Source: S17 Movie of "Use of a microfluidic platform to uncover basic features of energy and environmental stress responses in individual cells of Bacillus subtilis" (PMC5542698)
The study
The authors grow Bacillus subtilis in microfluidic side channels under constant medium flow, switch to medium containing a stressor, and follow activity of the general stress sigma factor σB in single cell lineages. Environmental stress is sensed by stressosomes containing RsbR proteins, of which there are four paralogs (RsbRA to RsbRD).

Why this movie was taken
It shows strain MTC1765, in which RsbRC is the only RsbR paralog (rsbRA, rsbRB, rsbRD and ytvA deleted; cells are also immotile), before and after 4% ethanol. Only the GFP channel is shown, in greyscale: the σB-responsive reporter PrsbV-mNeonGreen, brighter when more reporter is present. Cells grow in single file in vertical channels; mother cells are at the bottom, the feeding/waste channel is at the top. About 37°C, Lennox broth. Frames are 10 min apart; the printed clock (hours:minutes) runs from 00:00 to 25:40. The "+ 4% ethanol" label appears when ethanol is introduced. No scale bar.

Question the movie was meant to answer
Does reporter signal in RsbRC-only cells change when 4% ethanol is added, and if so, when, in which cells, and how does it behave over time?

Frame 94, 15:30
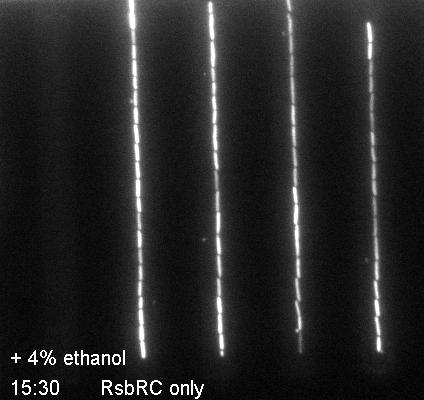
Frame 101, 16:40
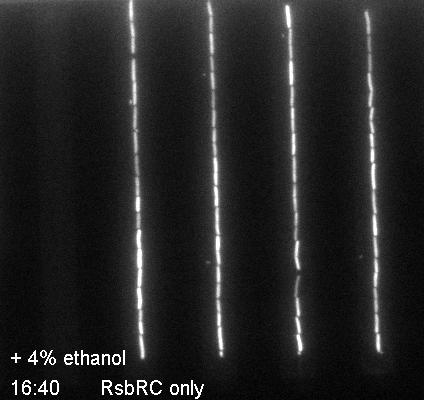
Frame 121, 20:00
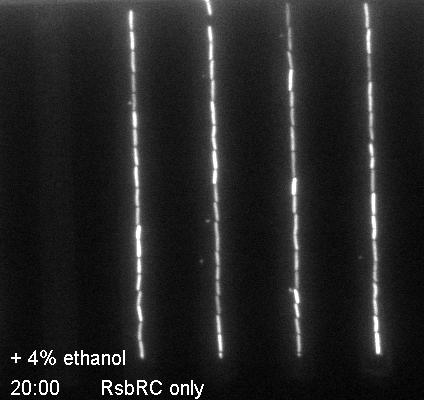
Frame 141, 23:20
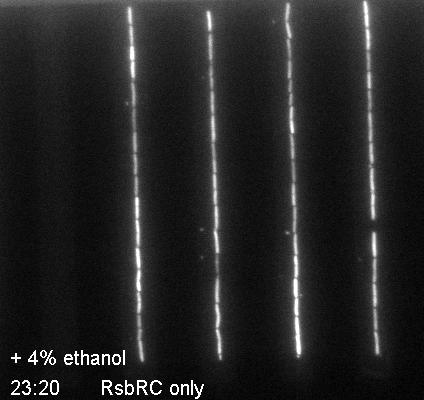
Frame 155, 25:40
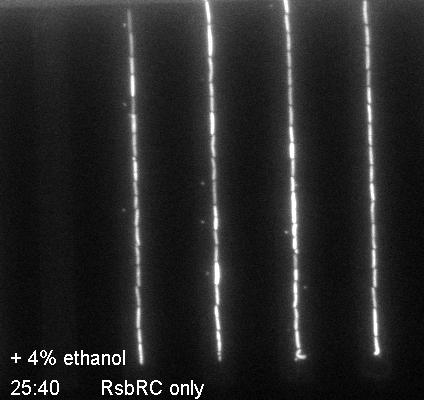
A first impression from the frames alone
Under constant ethanol, RsbRC-only mother lineages switch between high and low σB reporter states lasting hours, out of phase with each other. Seen: the rightmost mother end is bright from about 18:20 for several divisions, is dimmer than its own descendants by 22:10–23:20, and is bright again by 24:50. The third mother end becomes bright around 22:00–23:20, as the rightmost one falls. Descendants carry bright or dim runs outward. Known: stable reporter is diluted by growth, so a bright mother that keeps dividing must keep making it, and PrsbV drives σB's own operon. Inference: the state outlasts one division and is inherited for a few generations, longer than an isolated pulse diluted at the 45–50 min doubling time. Possible causes are operon feedback, slow exchange of RsbRC stressosome composition, or inherited stressosome clusters. Staggered activation in RsbRC-only cells has been reported; dwell times, inheritance and independence between channels would be the new part.

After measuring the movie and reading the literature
Stress-gene signal rises and falls over hours
Under constant ethanol, the bacteria at the closed channel ends do brighten and dim for hours at a time, much as the authors already reported, and four lineages in a clipped movie cannot tell overlapping random bursts from slow switching between two states.

Two tests the claim needs did not support it or could not be run. Memory in promoter activity, the first reader's own refutation test, was weak and could not decide; sister-to-sister inheritance cannot be measured here because clipping hides septa and sisters share reporter passively.

What is seen is real. All 4 of 4 RsbRC-only mothers spend at least two hours at a stretch above or below their own median reporter level. The rightmost brightens from about 18:00, is dim by 23:20 and bright again by 24:50; the third brightens at 22:00. Part of the flat bright period is display clipping, and a defocus at 21:10-21:50 affects every channel, but unclipped flanks keep the pattern. In 2 of 2 bright periods examined, reporter held or rose far above what dilution allows, so production continued over several divisions. Growth was unchanged in the rightmost lineage.

Persistent states are a different matter. Growth-corrected production has a mean autocorrelation of 0.14-0.16 at 40 min and about -0.05 at 60 min (0.22-0.25 and about zero with defocus bridged). Simulated bursts of 30-50 min reproduce this. A simulated two-state switch with three-hour dwell is disfavoured at 60 min but not excluded, least of all once clipping is included. Mothers 3 and 4 lean toward slow behaviour, mothers 1 and 2 do not, and one of four wild-type mothers is as persistent as mother 4. Long spells also occur in 14 of 20 mothers of the other four movies, so they are not shown to be an RsbRC property.

The opposite phase of channels 3 and 4 is strong in level (r = -0.60) but is 1 of 6 pairs here and 1 of 49 overall; in promoter activity it is only about -0.3. Chance is enough. Some pairs in other movies correlate positively, so shared drift also exists.

The source paper already describes the RsbRC response as repeated, stochastic events that often outlast a cell cycle, plots RsbRC 4% lineages in Figs 5 and 6 and S9, and shows their spread in S7 and S8. Fig 5A appears to be this same rightmost lineage. Later work reproduces the stochastic repeated response, and a circuit model puts pulses at rarely over one hour.

I favour overlapping short bursts, about 70%, with slow switching at about 20%. The mechanism, whether feedback, stressosome composition or inherited clusters, is untested. The unclipped 16-lineage traces behind Fig 5B could decide. The finding is real but largely already in the paper.

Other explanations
(1) Slow two-state or slow-component switching: about 20%. For: mothers 3 and 4 have production runs of 180-190 min and 40 min autocorrelation up to about 0.4; RsbRC 4% has the highest mean 40 min value of the five movies; a 3 h two-state switch is not excluded. Against: memory near zero at 60 min; no clear second mode; one wild-type mother is as persistent (0.45, run 200 min). Mean 40 min values elsewhere: RsbRC 2% -0.01, RsbRC 1% 0.06, RsbRA 4% 0.02, wild type 4% 0.10. (2) Antiphase between channels 3 and 4: under 3%. For: r = -0.60, below all circular shifts, -0.67 without defocus. Against: 1 of 6 pairs here, 1 of 49 over all movies; mean r 0.01; an equal value arises in 7-27% of simulated six-pair sets for bursts up to 50 min; promoter activity correlates only -0.30 to -0.36. (3) Shared drift: about 4%; RsbRC 2% pairs average r = 0.20 and some pairs elsewhere reach 0.65-0.68, so channels are not always independent. (4) Slower growth, focus or clipping alone: about 3%. Active inheritance by descendants cannot be separated from passive sharing of reporter and was not tested.

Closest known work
Nearest: PMC5542698 (source, opened), same strain, stress and apparently the same lineage; reports stochastic pulses often longer than one cell cycle. Left as new: only the growth-corrected production timescale, from 4 lineages, inconclusive. PMC9765535 (opened at passages): RsbRC-only cells in 2% ethanol again give a slower-onset, stochastic repeated response; no dwell times in the passages read. PMC10431680 (opened at passages): sigma-B circuit model stating pulse durations rarely exceed 1 hour; compatible with the bursts favoured here, not RsbRC-specific. PMC10900884 (opened at passages): treats the sustained average as repeated responses in single cells and tests fitness. PMC7031267 (opened at passages): heterogeneous sigma-B pulsing in biofilm medium. PMC8287880 and PMC6297224 (abstracts only): variability in sigma-V and multi-generation RpoS pulses in E. coli.

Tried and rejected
Corrected after checking: an earlier draft excluded 80 min bursts and put persistent states at 10%; simulated clipping, defocus bridging and a two-state power check do not allow that. First segmentation script failed, rewritten. Septum-based lengths miss divisions in clipped cells, so growth came from the stretch of the intensity pattern. Three of the other movies' left-most channels, and two in wild type, were dropped because the label was taken for a cell end. Channel 3 before frame 98 was not used as the same mother. Other movies are also clipped, RsbRC 2% most. Tests not run: sister-sister correlation against generations (septa unreliable, shared reporter dominates); operon uncoupling and tagged stressosomes (not possible from the movie).

